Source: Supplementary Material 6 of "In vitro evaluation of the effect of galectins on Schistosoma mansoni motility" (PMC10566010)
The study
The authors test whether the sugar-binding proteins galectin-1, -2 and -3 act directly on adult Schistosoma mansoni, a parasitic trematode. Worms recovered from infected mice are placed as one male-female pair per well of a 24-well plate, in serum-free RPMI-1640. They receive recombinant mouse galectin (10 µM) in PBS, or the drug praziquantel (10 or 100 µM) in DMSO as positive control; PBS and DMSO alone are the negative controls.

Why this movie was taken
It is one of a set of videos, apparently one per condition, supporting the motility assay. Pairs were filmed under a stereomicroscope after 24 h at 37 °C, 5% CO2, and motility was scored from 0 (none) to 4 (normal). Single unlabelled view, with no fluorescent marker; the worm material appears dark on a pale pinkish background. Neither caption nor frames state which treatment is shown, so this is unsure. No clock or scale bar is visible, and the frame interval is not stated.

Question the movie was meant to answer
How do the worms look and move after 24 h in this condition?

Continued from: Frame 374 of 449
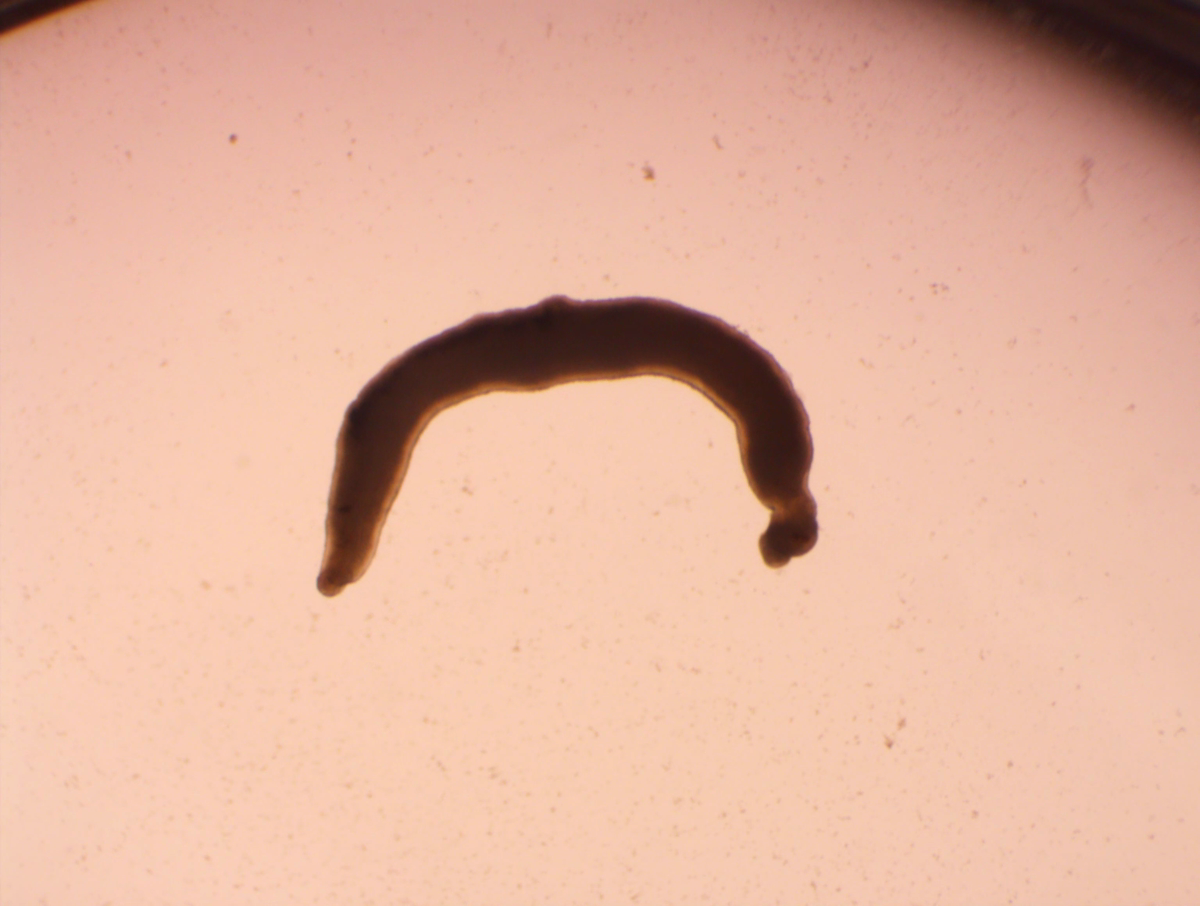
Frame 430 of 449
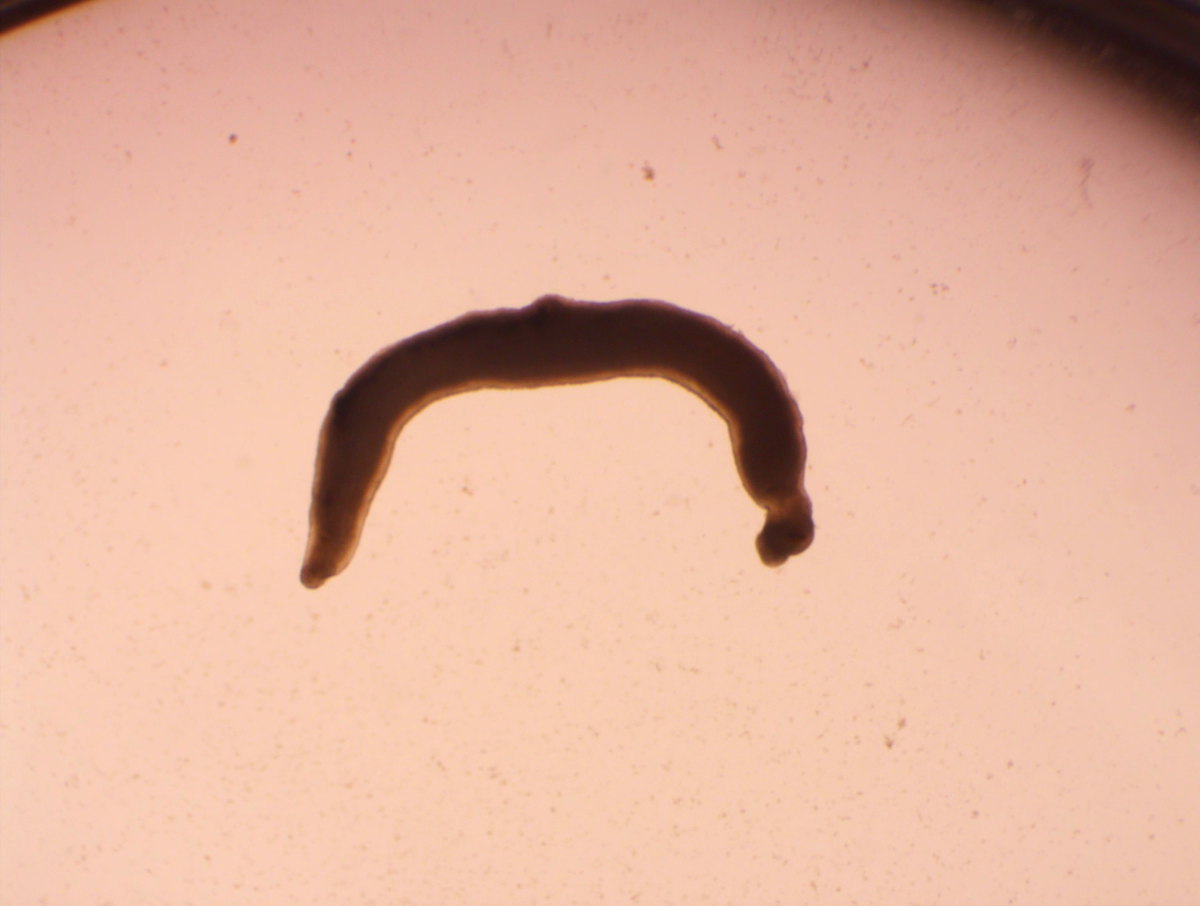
The worm runs another bending cycle: a brief inward bend, then an outward stroke that opens the arch further, a long hold, and the start of a new inward turn. The tail travels outward fastest in mid-stroke, slows, then stays almost still for about twenty frames, the longest rest since the early closing, before turning inward. That profile fits recruitment and fading of outer-side longitudinal muscle, with tension then balanced between the two sides; graded release of the inner side is still possible.

The hinge has moved forward again. The segment between the midbody bump and the posterior corner swings outward, straightening the midbody, while the bend at the corner hardly changes and the posterior third is mostly carried. The front of the trunk opens too, and the forebody turns outward by several degrees about a nearly fixed head tip, so the front takes part in this stroke while the tip still acts as a pivot.

The low inner shoulder flattens and stays nearly flat through this opening, so the link I drew between it and outward strokes is not consistent; slight rolling or local contraction may explain it better. Alternation persists without crawling or elongation.

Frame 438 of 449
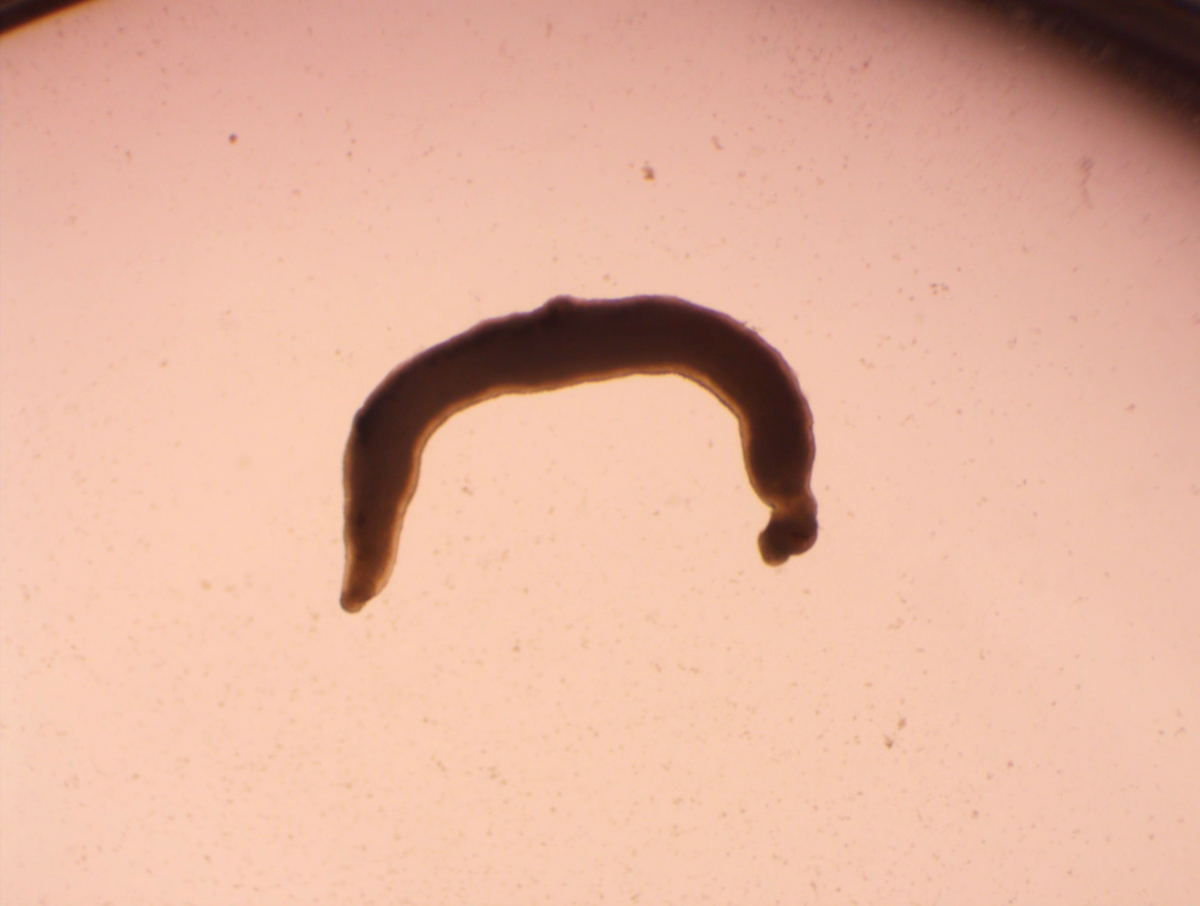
The worm is bending inward again, extending the slight turn at the end of its last outward stroke. The tail moves toward the head side in every step, somewhat faster past mid-interval, with no pause or reversal. Inner-side longitudinal muscle is probably being recruited gradually; elastic return from the widened arch could contribute, though it would usually start fastest.

The segment behind the midbody bump and the posterior third turn inward by a similar six degrees or so, so the main hinge lies near the bump and the tail is largely carried. The inner contour at the posterior corner becomes more angular, which may mean slight local shortening, although the corner as a whole does not close. The anterior trunk bows slightly outward while the head tip hardly moves, repeating the neck pivot of earlier closing strokes.

Bending in both directions can therefore involve the midbody as well as the front of the trunk. Thickness is unchanged and there is no crawling; the treatment is still undetermined.

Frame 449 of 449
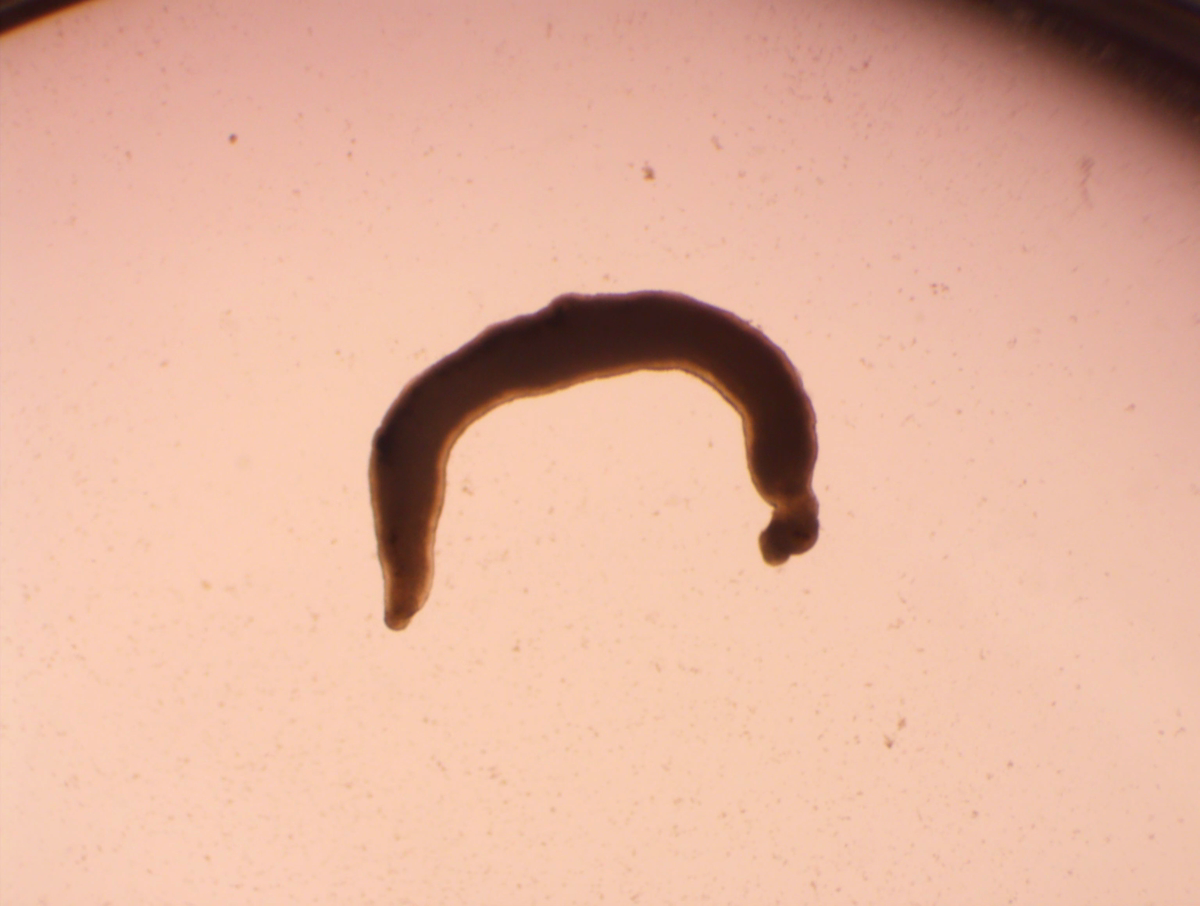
The worm carries its inward stroke on until the recording ends, with the pull gradually running down. The tail keeps moving toward the head side, but its steps shrink to roughly half their early rate, with no stop or reversal. Inner-side longitudinal muscle drive is probably fading, or nearing balance with the stretched outer wall; elastic return from the wide arch would also slow like this, though the stroke's earlier acceleration argues against recoil alone.

The segment behind the midbody bump and the posterior third turn together by about seven degrees, so the main hinge stays near the bump and the tail is mostly carried. The outer wall now slopes more steeply behind the bump, while the head tip stays fixed.

Across the movie, the worm alternates bends around a steady head tip, without crawling or clear lengthening. Its neuromuscular system works and can move the tail across about 40% of body length. In place the worm travels nowhere, but frame for frame it bends at least as much as the other worms of this study that I could compare, so its movement cannot be called reduced. Without treatment labels, nothing here can be attributed to galectin, praziquantel or culture itself.

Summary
A schistosome bends when longitudinal muscle beneath its tegument shortens on one side, pulling against soft, fluid-rich tissue that transmits force along the body. Nerves probably time these contractions. The worm, probably male, first closed its open arch into a U (frames 1 to about 185). Bending moved rearward: the front trunk and neck led (about 35–100), the midbody behind a small bump followed (about 96–125), and the posterior corner tightened last. A return stroke then began slowly and reached the fastest movement of the movie at 200–209, about 1.5% of body length per frame, before fading to a stop near 230. Shorter cycles followed: inward in two pushes to about 286, outward to 318, two small in-and-out cycles to 374, another outward stroke and a long hold to about 427, then inward to the end. The hinge lay mostly behind the bump, at times at the corner. The head tip stayed within about 2% of body length from frame 63 on, while the forebody behind it folded inward by some 55 degrees and later partly unfolded. Strokes that start slowly and peak late favour active contraction over simple recoil, though graded release of opposing muscle remains possible. During closing the body shortened by about 5%, with the rear thickening and the front midbody thinning by roughly 10%; no crawling or peristaltic wave appeared. Real speeds are unknown.

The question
The movie answers the descriptive question well for one worm. After 24 h it is alive, stout, largely continuous in outline and bends in both directions almost throughout: 1–185 show closing, 185–230 the first reversal, 231–449 continued alternation. The tail sweeps about 40% of body length. This rules out paralysis and rigid contraction of the rear, and the turning forebody shows the front can bend too. Compared with five other movies of the set, this worm is at least as active frame for frame (its silhouette changes by 9% of its area every four frames, against 5–8% in four of them), assuming similar frame rates. The remaining one, Supplementary Material 3, shows a tightly coiled worm with essentially no movement (0.2%), as spastic paralysis under praziquantel would look in other work (PMC6901322); its treatment is unlabelled here, so that is a guess. This worm is clearly unlike it. Motility is therefore not visibly reduced, but with one worm per movie and no labels, I cannot assign the authors' score or say which treatment this is.

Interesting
1. The head tip stays at one spot while the neck swings by about 6% of body length around it (63–449). This could be sucker grip on the well floor or simply the far end of a body that bends elsewhere. The fixed point is clear; its cause is uncertain. Side-view imaging, or nudging the worm with gentle flow, would test attachment.

2. A small bump persists on the outer midbody wall and sharpens during some outward strokes, and the main hinge lies just behind it. It could be a fixed muscle bunch, a tegument blister or a fold of the male's body. I am confident it persists, but not what it is. Scanning electron microscopy and muscle staining of the same worm would distinguish these.

3. No partner is visible, although wells held pairs. The pair may have separated, or the female may be hidden in the canal or outside the view. The other movies I compared also show a single distinct worm outline, so this is not peculiar to this worm and may reflect framing. Whole-well time-lapse and gentle opening of the canal would resolve it, and pairing rates could then be compared across treatments.

